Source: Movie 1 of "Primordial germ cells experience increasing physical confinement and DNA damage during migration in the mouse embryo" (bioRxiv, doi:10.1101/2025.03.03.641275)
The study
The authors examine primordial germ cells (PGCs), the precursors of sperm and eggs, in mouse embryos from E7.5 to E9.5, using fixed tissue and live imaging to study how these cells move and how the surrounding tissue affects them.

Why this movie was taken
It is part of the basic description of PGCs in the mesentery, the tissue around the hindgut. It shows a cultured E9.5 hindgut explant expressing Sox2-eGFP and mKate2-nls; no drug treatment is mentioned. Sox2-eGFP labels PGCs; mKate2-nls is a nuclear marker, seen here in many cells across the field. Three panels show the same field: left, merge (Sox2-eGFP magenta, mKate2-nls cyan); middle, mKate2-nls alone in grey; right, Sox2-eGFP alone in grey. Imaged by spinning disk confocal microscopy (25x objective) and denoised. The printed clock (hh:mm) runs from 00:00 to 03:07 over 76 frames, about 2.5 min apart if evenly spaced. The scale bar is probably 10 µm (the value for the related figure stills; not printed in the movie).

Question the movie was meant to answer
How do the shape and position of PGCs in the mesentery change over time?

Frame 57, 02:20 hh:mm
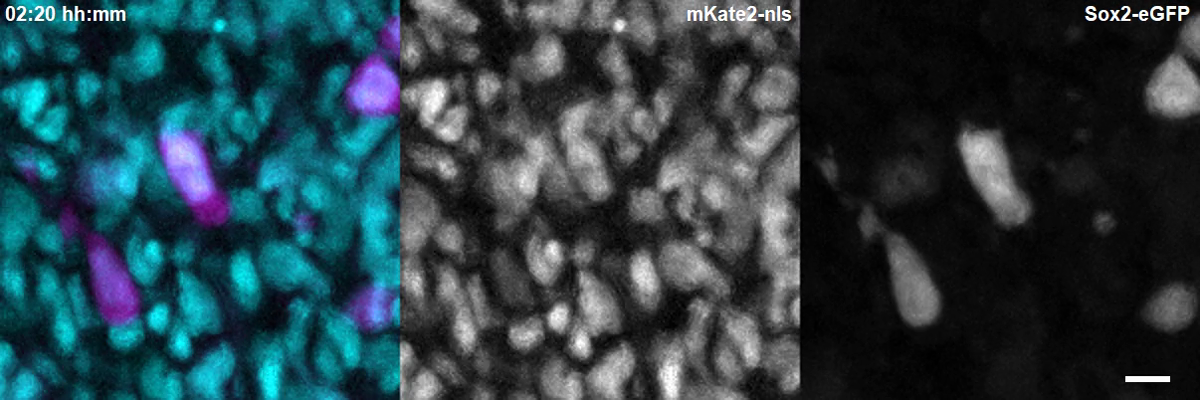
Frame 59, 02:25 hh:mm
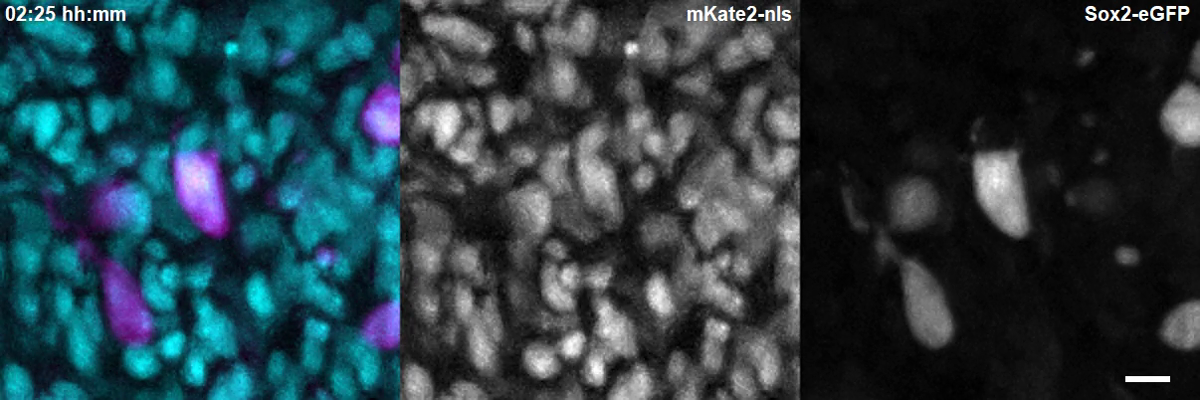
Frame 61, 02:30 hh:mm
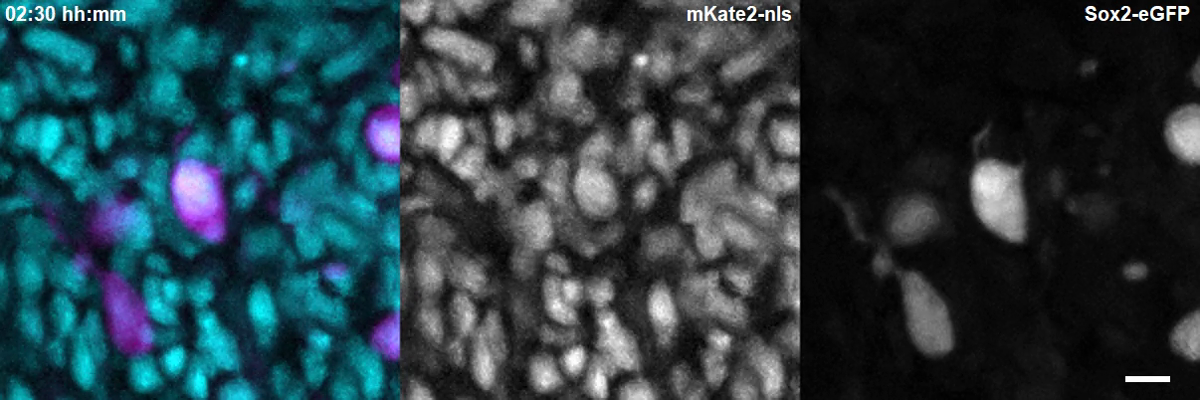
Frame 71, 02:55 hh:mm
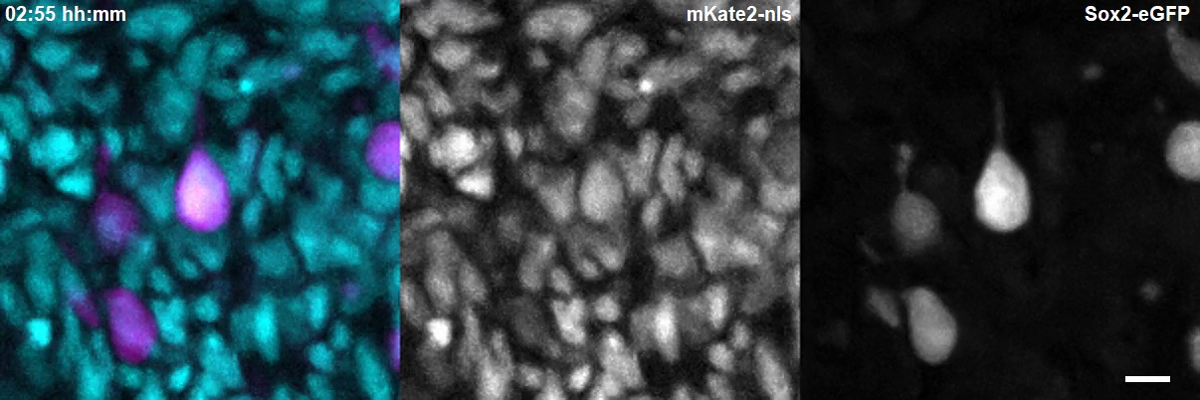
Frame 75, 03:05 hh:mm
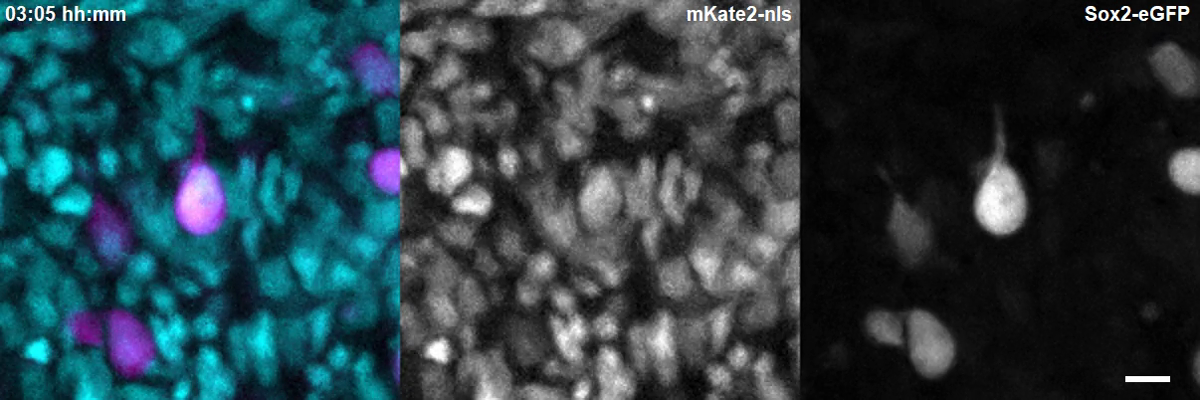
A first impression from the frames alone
A PGC gathers a nucleus-poor lobe behind a very thin neck. Seen: a bead beyond the neck at 02:17 enlarges by 02:40-02:50, looks detached at 02:55, and lies beside the body at 03:00-03:07, joined only by a thin eGFP bridge. The lobe finally holds almost no mKate2. At 02:40-02:50 it overlaps some mKate2, and a very bright somatic nucleus lies close by at 02:55-03:00. Known: C. elegans PGCs make nucleus-free lobes that neighbouring endoderm removes. Inference: this could be a mammalian counterpart, a prelude to shedding or somatic nibbling, or simply a folded, retracting process. The background does not predict it, but the movie ends before its fate is clear.

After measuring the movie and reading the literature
Germ cell's front swells behind a thin neck
In one migrating mouse germ cell the front swells into a bulb on a thin neck and stays so for at least 50 minutes; this is most simply a swollen, folding migratory protrusion, and nothing in the movie shows it being shed or eaten.

The tests that would settle this, a z-stack, a membrane or actin label and footage after 03:07, could not be run, and a focus/drift check failed. What follows is one cell in one view.

Mouse primordial germ cells crawl through the mesentery with long front processes and rounded bodies. In Movie 1 the neighbour of the featured cell swells at its front beyond a constriction. The bulb grows from 37 um2 (frame 56) to 78 um2 (frame 74) while the body falls from 212 to 163 um2; their sum stays within 235-251 um2 in 20 of 21 frames. The neck dims to a fifth of body eGFP at frame 71 and then brightens, partly through blur. Separation is never shown, and the bulb ends beside the body, touching or attached.

'Nucleus-poor' is only partly borne out. The bright half of the bulb has clearly less mKate2 than the body core in 8 of 21 frames (56-60 and 73-75), more in most others, and about the same at frame 76. The strong signal at frames 61-70 fits a somatic nucleus already there before the bulb arrives and separate after it leaves, but depth was not tested. Focus also drifts: the upper-left germ cell jumps in brightness at frame 76, as the bulb's values change.

Other movies make the shape ordinary. Three further germ cells, in 2 of 5 movies opened, carry front bulbs past a thin link. In Movie 4 one bunches its process into a bulb and stretches it again within 5-15 minutes, and a second loses its bulb by about 00:55. In the Movie 7 control a bead on a hairline is joined by a wide process and the cell elongates into it. None has a nuclear marker and none was shown to last 50 minutes. Break-up in Movies 5 and 6 looks different: irregular multiple pieces.

The source paper shows the anatomy in fixed tissue: Fig. 1d has a germ cell with swellings along a thin front process, and Fig. 1e labels cytoplasm-filled protrusions. It also reports fragmentation under confinement. The passages read do not mention this bulb.

In C. elegans, germ-cell lobes are eaten by endoderm. Here there is no cut, no vanishing lobe and no identified eater. I favour a swollen, folding protrusion (about 80%), then early mechanical fragmentation (12%); shedding or nibbling is remote. What remains new is one bulb's size and duration, with its cause and fate untested. Looking at the original z-planes or later frames would be the cheapest check.

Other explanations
1) Early confinement-driven fragmentation (about 12%). For: the authors report PGC fragmentation, including a small fraction in DMSO (Fig. 4d,f,g); neck minimum 0.19 at frame 71; bulb outlasts the comparators. Against: body stays smooth, one lobe only, neck signal recovers, although blur can mimic recovery. 2) Programmed shedding or somatic nibbling as in C. elegans (about 3%). For: a lobe on a thin neck beside somatic nuclei. Against: no severing, no loss of lobe signal, no identifiable eater; the very bright nucleus stays separate in the image. The mKate2 overlap at 61-70 cannot be told from wrapping without depth. The higher eGFP ratio in frames 73-76 is not evidence of sorting, since eGFP is a soluble reporter and the body edge adds blur. 3) A second PGC or its process entering the plane (about 3%). For: mKate2 overlap at 61-70; upper-left PGC is close. Against: followed frame by frame from this cell's tip, and mKate2 low in 8 of 21 frames. 4) Focus artefact as the whole story (about 2%). It probably contributes to area, brightness and the frame 76 values, since the upper-left PGC changes brightness, but it peaks at frame 67 and dims while the lobe goes on growing to 74.

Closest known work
Nearest, opened (passages): PMC12998503, the published source: same cells, swollen cytoplasm-filled protrusions and fragmentation; left as new is only the time course of this one bulb. PMC9536838 (opened, passages): C. elegans PGCs make organelle-filled lobes that endoderm cells cannibalise; same is a lobe on a germ cell; different are shown scission and digestion and mitochondrial content, none shown here. PMC12409985 (opened, passages): review, mouse PGCs in the dorsal mesentery make large irregular cytoplasmic and long thin protrusions in electron microscopy. Not opened, abstracts only: PMC6391022 (zebrafish PGC blebs fill by cytoplasm moving at constant cell volume), PMC10110502 (zebrafish PGC protrusion type changes with tissue), PMC6781437 (trogocytosis in development, not PGCs).

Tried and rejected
First two automatic segmentations discarded: one merged the lobe with the upper PGC or took only the neck, the next crashed and lost the focus/drift test, which was not rerun. A check uses hand-placed lobe seeds, checked on its overlay. A nucleus of the lobe's own at frames 61-70: judged unlikely, since the mKate2 object is there before and after, but not excluded by depth data. Detachment at 02:55: not upheld. Movie 4 automatic lobe tracking was too patchy to use, so Movie 4 rests on visual reading. My earlier draft said neighbouring PGCs do not change in step and that the lobe is nucleus-poor at the end; a check and frame 76 of a check required weakening both. Movie 2 with LifeAct was not obtained.

